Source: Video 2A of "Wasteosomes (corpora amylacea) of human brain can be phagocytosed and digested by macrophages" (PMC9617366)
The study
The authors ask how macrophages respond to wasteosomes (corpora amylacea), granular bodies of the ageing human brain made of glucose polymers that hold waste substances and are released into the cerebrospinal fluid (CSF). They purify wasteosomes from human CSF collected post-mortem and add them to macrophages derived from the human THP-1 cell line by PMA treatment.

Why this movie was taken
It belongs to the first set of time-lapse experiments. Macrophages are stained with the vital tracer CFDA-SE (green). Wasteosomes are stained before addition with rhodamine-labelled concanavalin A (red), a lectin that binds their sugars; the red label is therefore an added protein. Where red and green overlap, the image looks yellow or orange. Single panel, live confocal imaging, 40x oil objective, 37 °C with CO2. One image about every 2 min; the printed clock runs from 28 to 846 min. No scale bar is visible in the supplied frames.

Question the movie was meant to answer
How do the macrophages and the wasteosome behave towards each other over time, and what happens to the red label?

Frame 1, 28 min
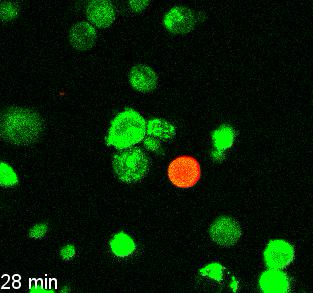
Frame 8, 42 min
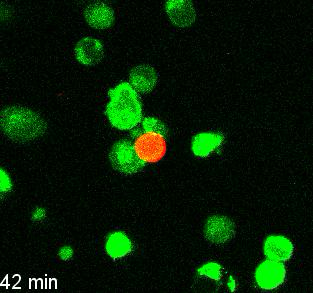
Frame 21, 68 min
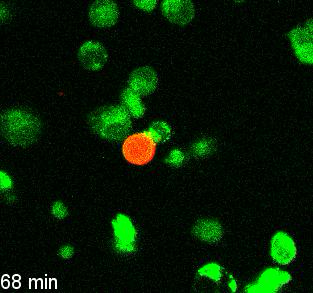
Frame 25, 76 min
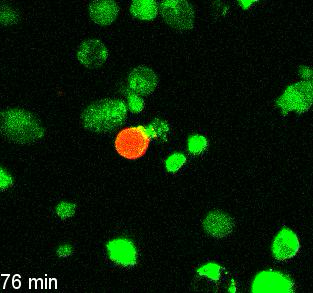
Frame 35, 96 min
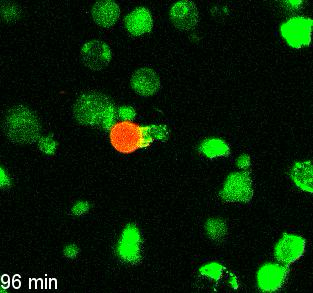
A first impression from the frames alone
The main lectin-collecting partner may be a leaky or damaged cell that stains passively. Seen: this cell is already lacy and granular at 28 min, before any contact. It never shows the even tracer fill of its neighbours, and its label forms networks, rims (702 min) and puncta around a tracer-poor interior. It stays on the sphere for about 13 h. Known: concanavalin A binds mannose-rich glycoproteins, which are abundant in the ER and other internal membranes and become reachable once a membrane leaks. Inference: lectin coming off the body could stain a permeable cell without active stripping or endocytosis. Repeated shape change without swelling argues for a living cell, but its neighbours could be moving it. This bears directly on what the spread of label means.

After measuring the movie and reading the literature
Lacy macrophage is probably alive, not passively stained
The lacy-looking immune cell that takes up red label from a brain granule keeps rearranging itself for 13 hours, unlike dead remains in the same movie, so this one cell is more probably alive than a leaky cell being stained, although no death dye was used to prove it.

No death dye was used, and no proven dead cell touches a labelled sphere, so whether this cell's membrane is intact cannot be tested directly. What follows concerns one cell in one movie.

Two macrophages hold a lectin-coated wasteosome for about 13 hours. The first reader suspected that the right-hand, lacy one is damaged and that lectin simply soaks into it. The description is mostly right: it is granular before contact, stays attached to the end, and its red forms puncta, webs and, for about one frame, a rim. But granularity is no mark of damage here. Two bystanders are equally textured, and the left partner, even at first and clearly motile, ends just as lacy and red.

The movie supplies its own dead controls. One red-carrying cell swells, loses its tracer within minutes and becomes an immobile crescent; a debris clump never moves by itself. Both keep their pattern between frames (about 0.95). The lacy cell does not, even when sphere and partner are still and no neighbour touches it: median 0.76, against 0.94 expected from camera noise, lower in 23 of 23 pairs. This is the test the first reader asked for, and it favours life. Rolling out of plane could contribute, tighter masks narrow the gap (0.73 against 0.90), and outline overlap showed no difference.

Red appears first at the contact and later on the far side, too strongly to be glare. The crescent and debris gain none, which excludes staining from the medium but not by contact. In Video 2B a lacy cell touching a labelled sphere in 187 of 194 frames only rises from 14 to 27, against 13 to 72 here in about 150 min. That is a hint only, because its own integrity is unclear. In Video 3A one crawling macrophage acquires the same web from a covalent dye without lectin.

So a living cell gaining label at the contact is the best reading (about 80%); a leaky cell keeps about 10%. Whether label is inside or on the surface, and whether fragments are torn or lectin detaches, is untested. The report that macrophages did not seem to strip coated glass beads (PMC12716991) counts somewhat against tearing.

The event is the paper's own: Fig. 2A arrows this cell, and the text describes rising red and surface spots. The missing viability control is a fair criticism, but not a finding.

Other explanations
(a) Leaky cell passively stained by shed ConA (first reader), about 10%. For: granular from the start, internal-looking network, ConA binds internal glycoproteins (established knowledge). Against: motion, no lysis event, weak hint from 2B. The 2 dead objects here gained no red (ghost red sum 5,400-7,500 to frame 270, then 1,700-3,800; debris mean 11.5 to 5.4), but neither touches the sphere, so they exclude staining from the medium only, not by contact.
(b) Stressed or dying but still intact cell, about 10%. For: small, granular, never leaves. Against: rearranges to the end.
(c) Within the living-cell reading: ConA detaches and coats or caps on the surface, as against torn or swallowed fragments. Not separable; rim and contact-first gain fit coating, NHS transfer shows ConA is not required in that experiment.
(d) Pushed by neighbours or sphere. Against: 23 isolated quiet pairs. Out-of-plane rotation remains possible.
(e) Glare from the sphere. Rejected: halo 3-5 against 28-90.

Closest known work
PMC9617366 (opened): same cell and event, read as erosion and incorporation; does not consider cell integrity. Left as new: only the motion test and the in-movie dead controls, which are a check rather than a finding. PMC12716991 (opened, passages): macrophages trogocytose soft opsonized cells, and never seemed to strip lipid-coated glass beads; same question of partial uptake, different targets, no lectin. PMC7956485 (trogocytosis review) and PMC3087723 (vitronectin on necrotic cells): abstract openings only, leads not tests. No paper found on ConA shed from a particle staining a leaky phagocyte (2 searches; weak negative).

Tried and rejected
Outline overlap: no discrimination, 0.77 for granular cell and ghost. First track jumped to the left partner and the ghost track drifted; redone. Guided masks catch a touching neighbour in frames 61, 125, 292, 318, 408. The first quiet-pair test checked neighbours in one frame of each pair only (n=29); repeated checking both (n=23), same median. First noise ceiling used a noisy template (0.97) and was replaced by a denoised one (0.94). Tight-mask ghost test returned no usable frames; unregistered ghost correlation is 0.47-0.93 owing to jitter and neighbours. Tight masks narrow the gap (0.73 against 0.90). Texture CV did not isolate the cell. Loss from the sphere not measurable. 2B lacy cell was first taken as a strong control; its 0.86 correlation and unknown integrity reduce it to a hint.

